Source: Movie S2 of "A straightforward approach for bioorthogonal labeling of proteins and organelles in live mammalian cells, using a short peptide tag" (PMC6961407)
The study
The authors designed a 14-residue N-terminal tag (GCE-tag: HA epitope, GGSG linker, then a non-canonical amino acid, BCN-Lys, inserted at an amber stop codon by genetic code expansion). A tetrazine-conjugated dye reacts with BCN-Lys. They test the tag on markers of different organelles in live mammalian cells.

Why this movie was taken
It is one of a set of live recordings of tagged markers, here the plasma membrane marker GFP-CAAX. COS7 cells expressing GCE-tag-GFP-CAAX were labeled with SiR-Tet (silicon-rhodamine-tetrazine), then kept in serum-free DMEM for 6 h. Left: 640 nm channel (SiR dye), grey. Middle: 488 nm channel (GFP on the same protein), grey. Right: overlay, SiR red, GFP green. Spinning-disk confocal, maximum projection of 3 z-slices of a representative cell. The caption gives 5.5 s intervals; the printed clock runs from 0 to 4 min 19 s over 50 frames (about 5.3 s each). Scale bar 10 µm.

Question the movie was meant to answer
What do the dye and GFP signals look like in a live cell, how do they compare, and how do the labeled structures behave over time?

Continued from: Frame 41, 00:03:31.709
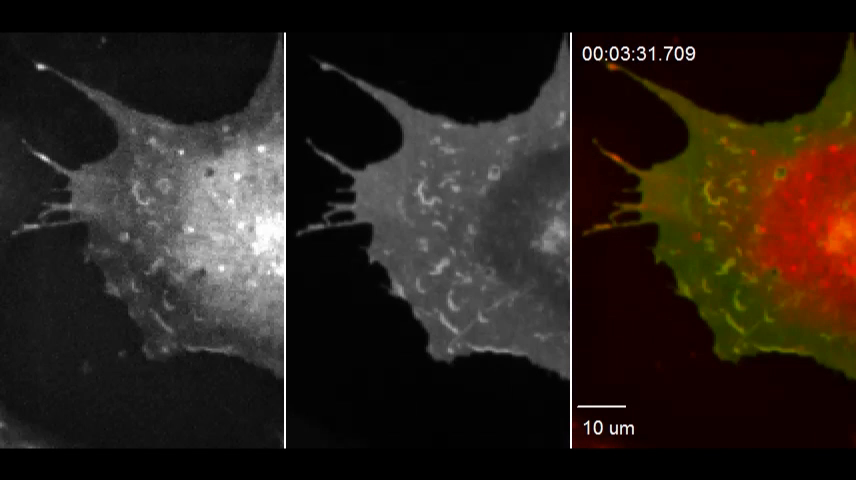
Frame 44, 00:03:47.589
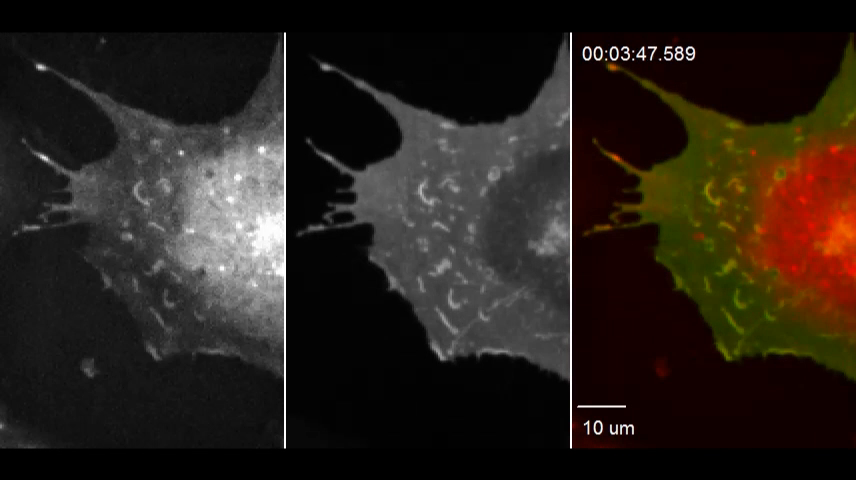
The lower margin is pulling in its new lobes and tightening, so the ruffling burst was brief. The lobes still scallop the edge at 3 min 37 s, then mostly flatten over the next 10 s, leaving one small tab and a nearly straight edge. The blunt lower corner narrows to a bright point in both signals. Membrane folding back there would explain the brightness; contraction along the edge between anchored points could straighten it, but neither myosin nor adhesions are labelled. The bottom ridge holds its place but dims.

The hook formed by the former zigzag smooths into a crescent without leaving its site. The ring-like SiR shape beside it now shows as an arch, matching the arch that GFP shows there, so it was probably a bent fold rather than a sealed vesicle.

The first vacuole's GFP rim rounds while its SiR hole stays put; the second hole softens again, perhaps with focus. The compact SiR-rich disc flattens slightly in place, consistent with an endosome or lysosome. The returning SiR-only body outside the cell never joins the margin, as expected of debris.

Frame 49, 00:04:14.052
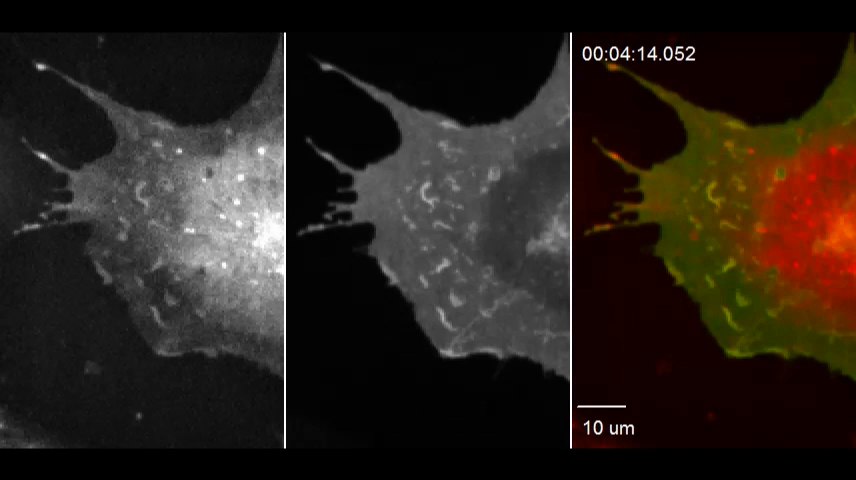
The lower margin is redistributing its folded membrane along the edge. The bottom ridge dims by 3 min 58 s while the corner curves. Over the last 10 s the corner's bright point stretches into a thin rim running round onto the bottom edge, and a thicker fold forms on the side edge nearer the processes. Both signals follow these changes, so labelled membrane is refolding there. From about 3 min 58 s a short spike grows from the small tab on the side edge, reaches a few micrometres and is gone again by 4 min 14 s. Its base lies about 6 µm from that of the earlier thin fibre, so it is probably a new, short-lived filopodium-like projection, not the old fibre returning.

Deeper in, one J-shaped segment thickens into a compact wedge and a straight neighbour kinks, both in place. Pliable folds suit this, but tubules remain possible. The arch beside the crescent becomes indistinct.

Small SiR-rich puncta near the central region become visible or shift after about 4 min, and one pairs with a neighbour; moving endosomes or lysosomes are plausible. The larger SiR-rich disc looks smaller and angular as it dims, which the recurring focus shift could explain. Both vacuoles' SiR holes persist in place.

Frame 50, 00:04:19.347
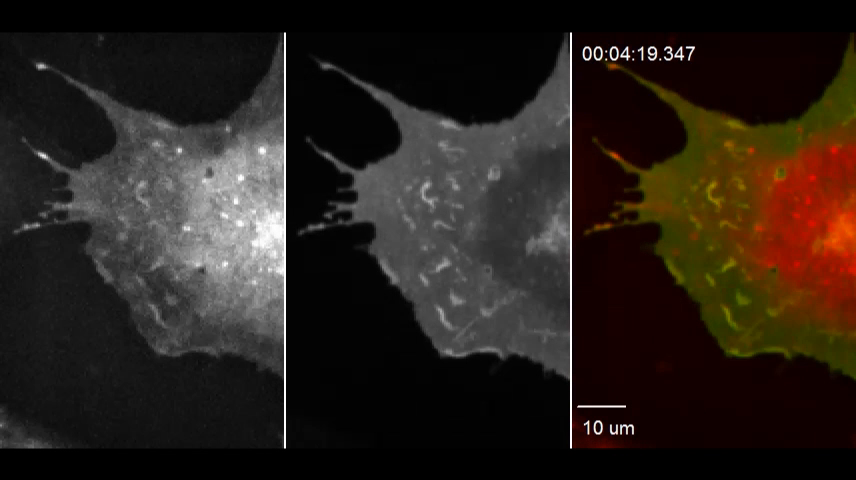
The cell mostly holds its organisation in this last interval, with membrane still being redistributed around the lower corner. The bright rim there dims and joins the bottom edge as a more continuous curve, while the thicker side fold nearer the processes lengthens and fades. Both suit folded membrane flattening, with no clear advance of the edge.

The second vacuole's GFP ring, traceable for over half a minute, now encloses a clearly darker SiR hole. Rim and hole together make it a good case for a second membrane-bounded compartment excluding the dye pool, though focus probably deepened the hole.

Nearby, the paired SiR-rich puncta shift together by about half a micrometre, and another lengthens slightly. Small endosome or lysosome movements are plausible. The former large disc fades further, perhaps with focus. The crescent stays anchored.

Overall, dye and GFP agree on edges, processes and folds but still differ in the central pool and puncta. The movie never resolves a completed uptake event, so the segments remain probable folds, not proven ones.

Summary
This COS7 cell carries one lipid-anchored protein with two readouts: GFP within the protein, and SiR bound to BCN-Lys near its N-terminus. Together they report how plasma membrane is folded and moved. The lower margin was the active region. Its folded edge spread into a thin sheet within about 16 s, then refolded. A ring 3-4 µm across formed by 1 min 30 s and opened by 1 min 41 s. The margin threw out a long flap at about 2 min 12 s, which swung until about 2 min 23 s, reached about 12 µm and vanished after 2 min 33 s. A second, brief burst of lobes came at about 3 min 21 s and flattened by 3 min 48 s. The rapid reversals suit ruffles that fold and tip, probably driven by actin, which is unlabelled. Ruffling brought no net spreading: the visible cell area stayed within about 1% of its mean. The longer thin processes largely held their positions, while a finer fibre swung and disappeared. Most larger curved segments bent in place over tens of seconds, as pliable folds would, though tubules remain possible. Two vacuole-like compartments could be followed; no uptake event was resolved from start to finish.

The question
The movie answers the question partly. SiR and GFP agree on the margin, processes and most curved segments, and they change together, as at 0:42, 2:07 and 3:10. The dye therefore follows the tagged protein at the plasma membrane. They disagree deeper in the cell: a broad central SiR pool overlies a mostly GFP-dim zone from 0:00 to 4:19, and many SiR-rich puncta carry little GFP. The GFP-dim zone may partly be where the thicker cell lifts its upper membrane out of the three slices, but that cannot supply the extra SiR. In the study's peroxisome-marker recording, made with the same tag and dye, SiR also fills whole nuclei that lack GFP, so SiR pools without the tagged protein do occur. Such nuclear signal is known from nuclear tRNA synthetase and tRNA (PMC5215487). Here the pool shows no nuclear outline and surrounds vacuoles, so at least part is probably cytoplasmic; its chemical source is not resolved without an untagged or dye-only control.

Behaviour over time is clear: fast margin remodelling, slower anchored segments and long-lived vacuoles. A cell-wide swing in SiR haze and GFP sharpness, repeating about every 80 s, is probably focus. It accounts for much of the fading and return of the large SiR-rich punctum and the vacuole holes, so those should not be read as biology.

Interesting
1. A GFP-positive patch lies inside the central GFP-dim zone, where SiR is also brightest (0:00 to 4:19). It could be Golgi or recycling endosomes carrying GFP-CAAX. Moderate confidence that it is internal membrane, low on identity. Test with Golgi and Rab11 markers.

2. Two vacuoles at the border of the GFP-dim zone exclude the central SiR pool and have GFP rims, the first clear by 0:21, the second from about 3:40. They may be macropinosomes, or swollen compartments after 6 h without serum. Fairly confident they are membrane-bounded, unsure of origin. Test with fluorescent dextran, macropinocytosis inhibitors and a serum-fed control.

3. Bright spots at or near the tips of the upper processes have several times more displayed SiR per GFP than the thin cell body, from 0:00 to 4:19. Dye may be retained there, or GFP may be less fluorescent; a migrasome-like swelling is a more speculative reading. Fairly confident of the contrast within this movie, low on cause, since display scaling is unknown. Test with calibrated ratio imaging, a dye-only control and a tetraspanin-4 marker.

